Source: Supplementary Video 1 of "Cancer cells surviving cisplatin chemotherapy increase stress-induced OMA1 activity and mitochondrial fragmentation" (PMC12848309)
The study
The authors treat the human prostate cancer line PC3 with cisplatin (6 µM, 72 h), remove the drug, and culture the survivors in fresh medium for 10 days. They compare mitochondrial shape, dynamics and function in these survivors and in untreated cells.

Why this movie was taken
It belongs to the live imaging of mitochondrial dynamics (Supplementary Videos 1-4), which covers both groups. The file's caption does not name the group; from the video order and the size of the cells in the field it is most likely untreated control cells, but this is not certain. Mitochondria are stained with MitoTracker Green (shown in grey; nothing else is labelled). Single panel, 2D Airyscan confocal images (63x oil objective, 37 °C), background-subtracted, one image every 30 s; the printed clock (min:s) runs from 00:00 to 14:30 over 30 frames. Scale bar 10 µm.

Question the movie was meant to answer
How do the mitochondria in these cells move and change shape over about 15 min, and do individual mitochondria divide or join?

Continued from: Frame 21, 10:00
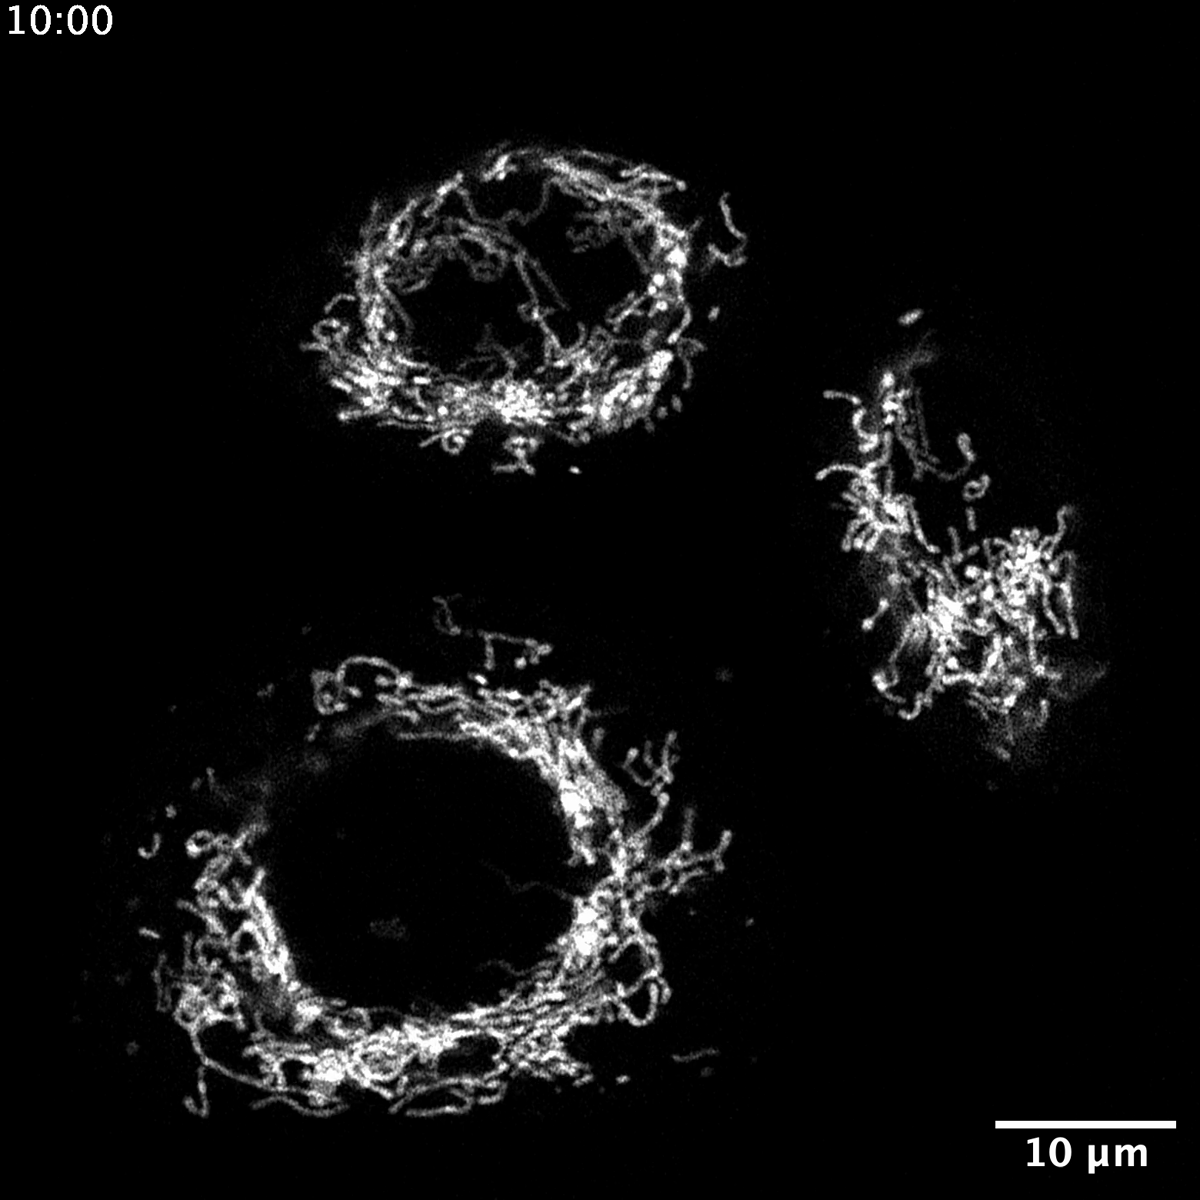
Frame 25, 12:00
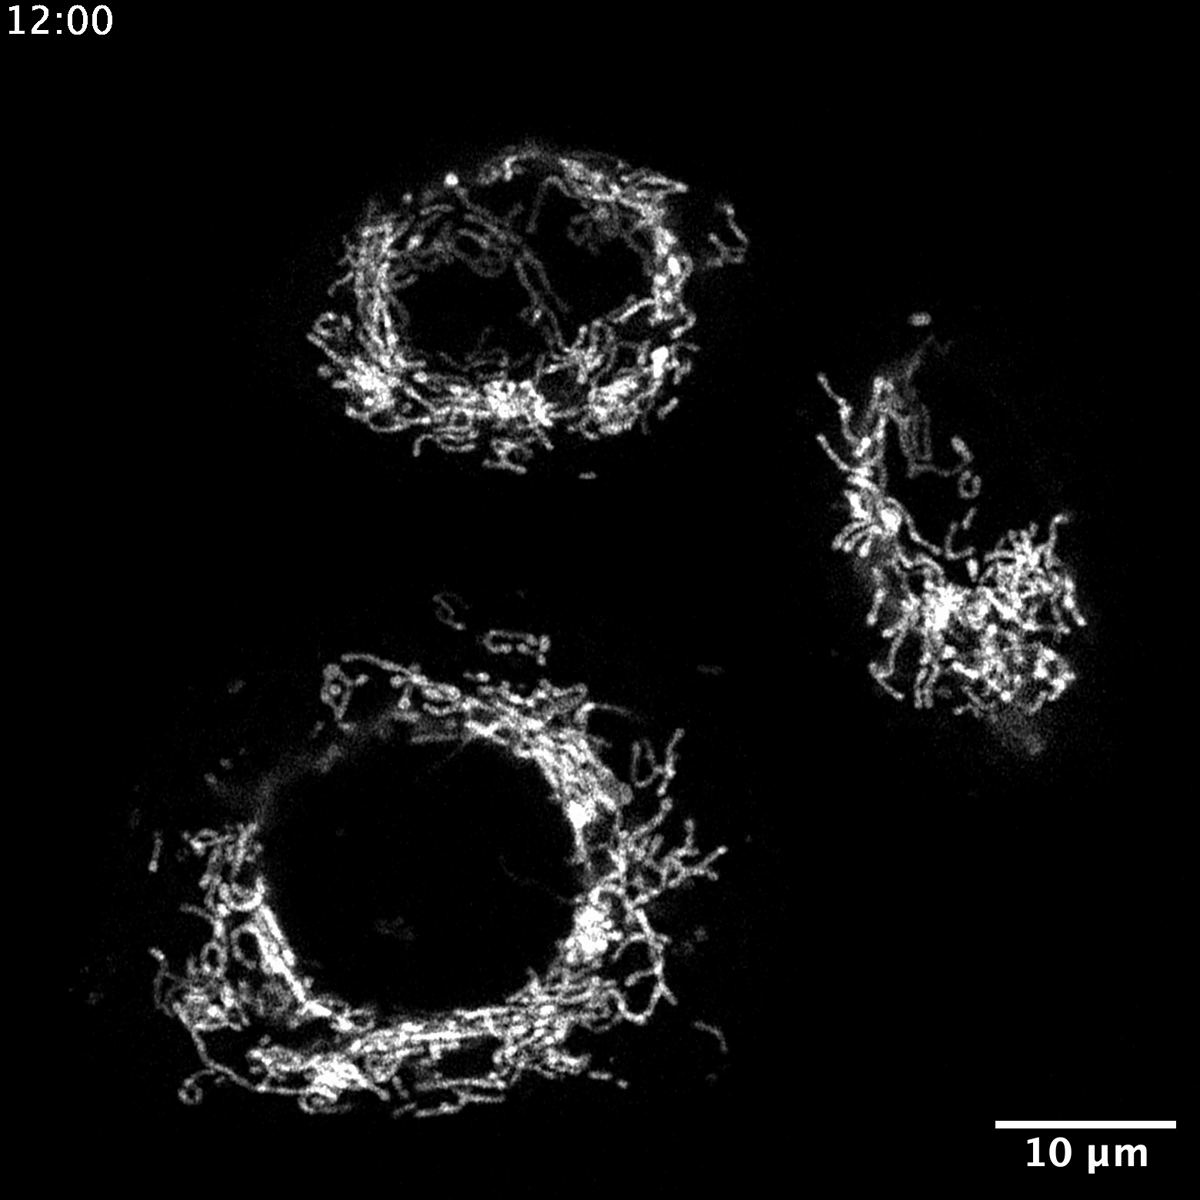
The cells now show mitochondria that part and rejoin at the same place within about 1.5 minutes. In the third cell, the outer rod that joined the edge tubule around 07:00-08:00 is separated from it by a clear gap from 10:30 to 11:30, then meets its end again by 12:00. At the lowest cell's outer margin, a side branch comes off a long curved tubule at 10:30, curls up, and is linked to it again by 12:00, now with a small ring at its tip. Division followed by fusion of the same partners is common in other cells (PMC3359327) and could explain both, but ends that touch without merging, or that tilt out of the optical plane, could look the same.

The third cell keeps the fine thread joined to the bright rod, now about 4.5 minutes after contact, so this remains its strongest candidate fusion. The ring in the hollow comes close to the thread's end, and the short rod nearly touches a branch beside the mass by 12:00, both too recent to call fusion.

More continuous short tubules replace many beads in the third cell's mass and along the upper cell's facing rim, which argues against progressive fragmentation, though part of the gain may be tubules coming into focus. The small separate mitochondrion at the lowest cell's margin turns and bends.

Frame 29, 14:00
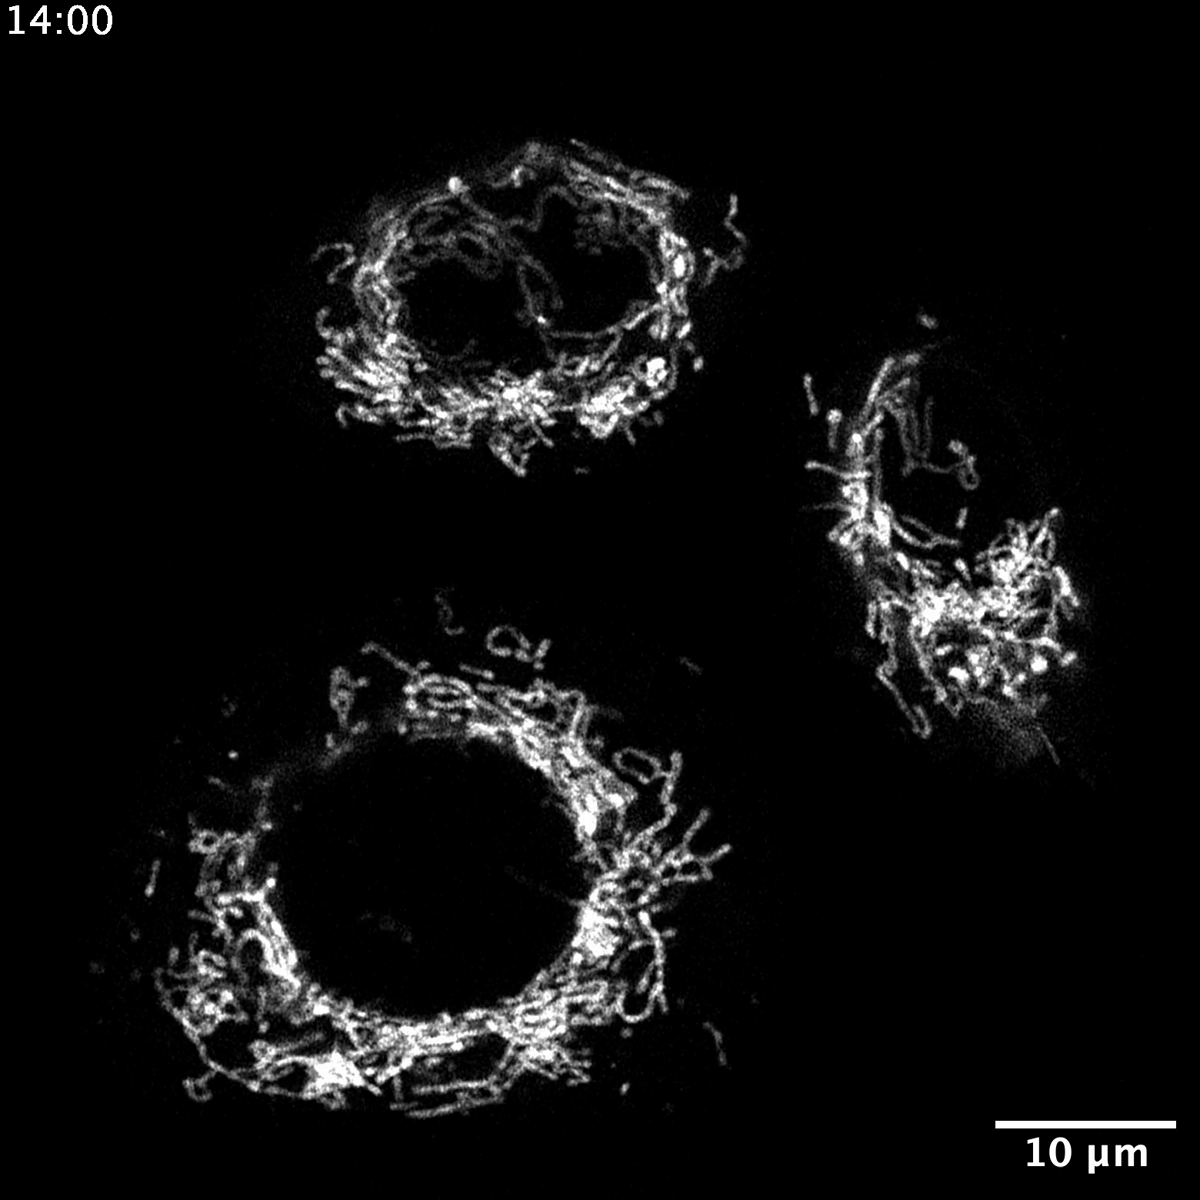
The third cell's edge tubule now lets go of its outer rod again. The two look continuous at 12:30 and 13:00; by 13:30 the rod, about 2.5 µm long, lies separate, and by 14:00 it has turned while the remaining stump ends in a bright bead. Few mitochondria overlap here, so the separation is clear. Drp1-driven scission after a short-lived fusion fits, but the same rod had already parted and rejoined at this end, so repeated touching without merger is also possible; Drp1 is not labelled here.

At its far margin, this cell extends a tubule roughly 3 µm outward by 13:00, probably by motor pulling along microtubules, and the tip then folds into a hook. Fine threads also reach out from this margin and, at 14:00, from the edge facing the upper cell. In the hollow, the ring reaches the bright rod on the fine thread by 13:00 and remains in contact, a new candidate fusion. The short rod drops its near-contact with the branch.

Rounded knots persist in the lower tangled mass among longer tubules, so recovery from beading is incomplete; focus change or mild photostress could contribute. In the lowest cell, an open-ended loop beside the nucleus-surrounding network closes by 14:00. The other networks persist.

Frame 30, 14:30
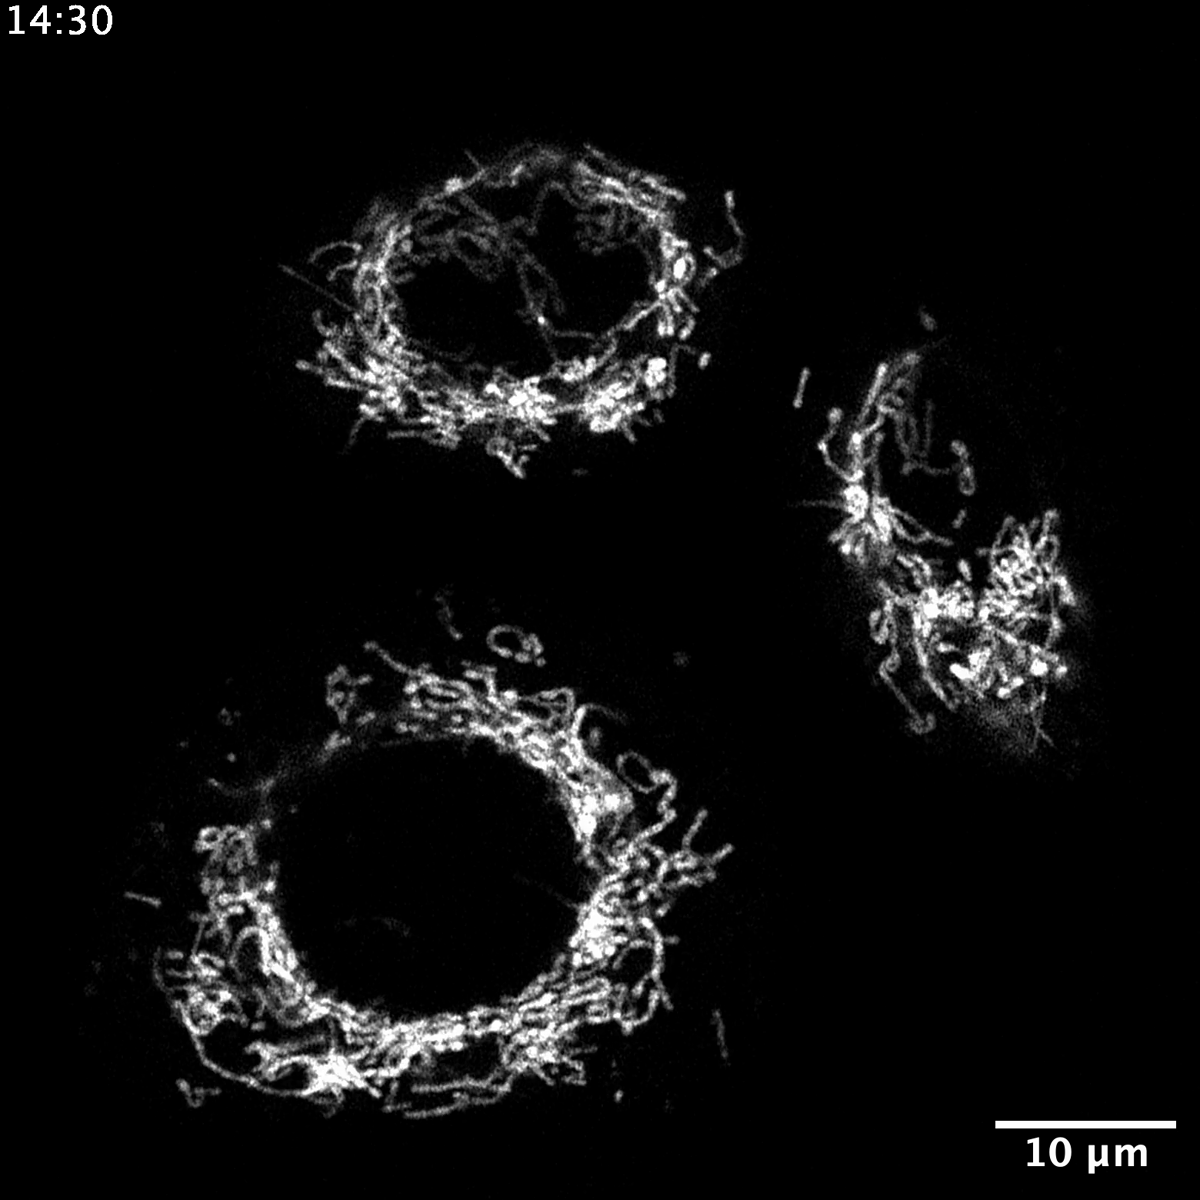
The third cell appears to follow its recent separation with a join at the same edge. The stump left behind now meets the tip of a neighbouring side branch, and the two form one angled tubule. Mitofusin- and OPA1-driven fusion could do this, but with only one frame after contact, touching is equally possible. The rod that broke away turns again and stays apart for a third frame. In the hollow, the ring still touches the bright rod, about 1.5 minutes after contact.

In the lowest cell, the ringed side branch at the outer margin comes off its long curved tubule again, after about 2.5 minutes of renewed contact, so this pair too alternates between joined and separate. An isolated rod there swings round by well over 45° in 30 s. The upper cell shows a straight, fine thread 4-5 µm long reaching outward, and the third cell's thread toward it has lengthened since 14:00; both are probably pulled by motors along microtubules, or newly in focus.

The movie ends with all three networks intact: divisions and fusions are plausible, but neither clearly dominates.

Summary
The three PC3 cells keep their mitochondria as branched networks around the nucleus throughout, while reshaping individual tubules within 30 s to a few minutes. In mammalian cells generally, Drp1 divides mitochondria, mitofusins and OPA1 join them, and motors move them along microtubules. None of these proteins is labelled here.

The third cell's pattern changes most over the movie: from 00:30 to 02:00 its long parallel tubules give way to beaded segments and knots. From 02:00 to 05:30 one tubule repeatedly touches and leaves a branch of the tangled mass. Candidate divisions appear at its tip by 05:00 and in the hollow by 06:00 and 09:00-10:00. A fine thread meets a bright rod by 07:30 and stays with it. At the edge, one rod joins a tubule at 07:00-08:00, is apart from 10:30 to 11:30, rejoins by 12:00 and parts again by 13:30. Beading eases by 12:00, but some knots remain.

The lowest cell does the same at its margin: a side branch comes off a long tubule at 10:30, is linked again by 12:00 and is off at 14:30. A small separate mitochondrion there touches a bead and then travels away. The rings of the lowest and upper cells otherwise change by local bending, looping and branching. No cell fragments its network wholesale.

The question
The movie answers this partly. Movement and shape change are clear: tubules bend, extend, retract and form loops, one small mitochondrion moves 2 µm in 30 s, and separate rods turn within 30 s. Division and joining are probable but unproven. What stands out is that the same partners part and meet repeatedly, within one to a few minutes. Paired fusion and fission of this kind is common in HeLa and mouse cells (PMC3359327), but contact without membrane merger would look alike. The bright end lost from the third cell's tip by 05:00 is the best lasting separation.

The fine thread and bright rod, together from 07:30 to 14:30, are the strongest candidate fusion. A single optical plane, 30 s intervals and no marker of shared contents prevent reliable rates. The group is most likely untreated: the study's Videos 3 and 4 show far larger cells, as expected of PC3 cells that survive cisplatin (PMC11527255).

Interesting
First, the third cell beads and knots its mitochondria much more than its neighbours. It could differ in cell cycle, attachment or light sensitivity. The difference is clear, its cause unknown. Varying the light dose and adding calcium, membrane-potential and cell-cycle reporters would test this.

Second, the lowest cell keeps a dense mitochondrial cluster against one side of its nucleus from 00:00 to 14:30, near where fine threads cross the nuclear area in many frames. It may mark a microtubule-organising centre or a tethering site. I am confident it persists, but not of its identity; centrosome and microtubule labels with three-dimensional imaging would help.

Third, the cells form small loops and rings, such as the ring in the third cell's hollow from 08:30 and the one at the lowest cell's margin at 12:00. In other cells, rings can follow stress or self-fusion. The hollow's ring curls up from a hook and looks open again around 11:30, so it may be a coil rather than a closed ring. Faster volumetric imaging would test closure, and matrix photoactivation would test continuity with neighbours.

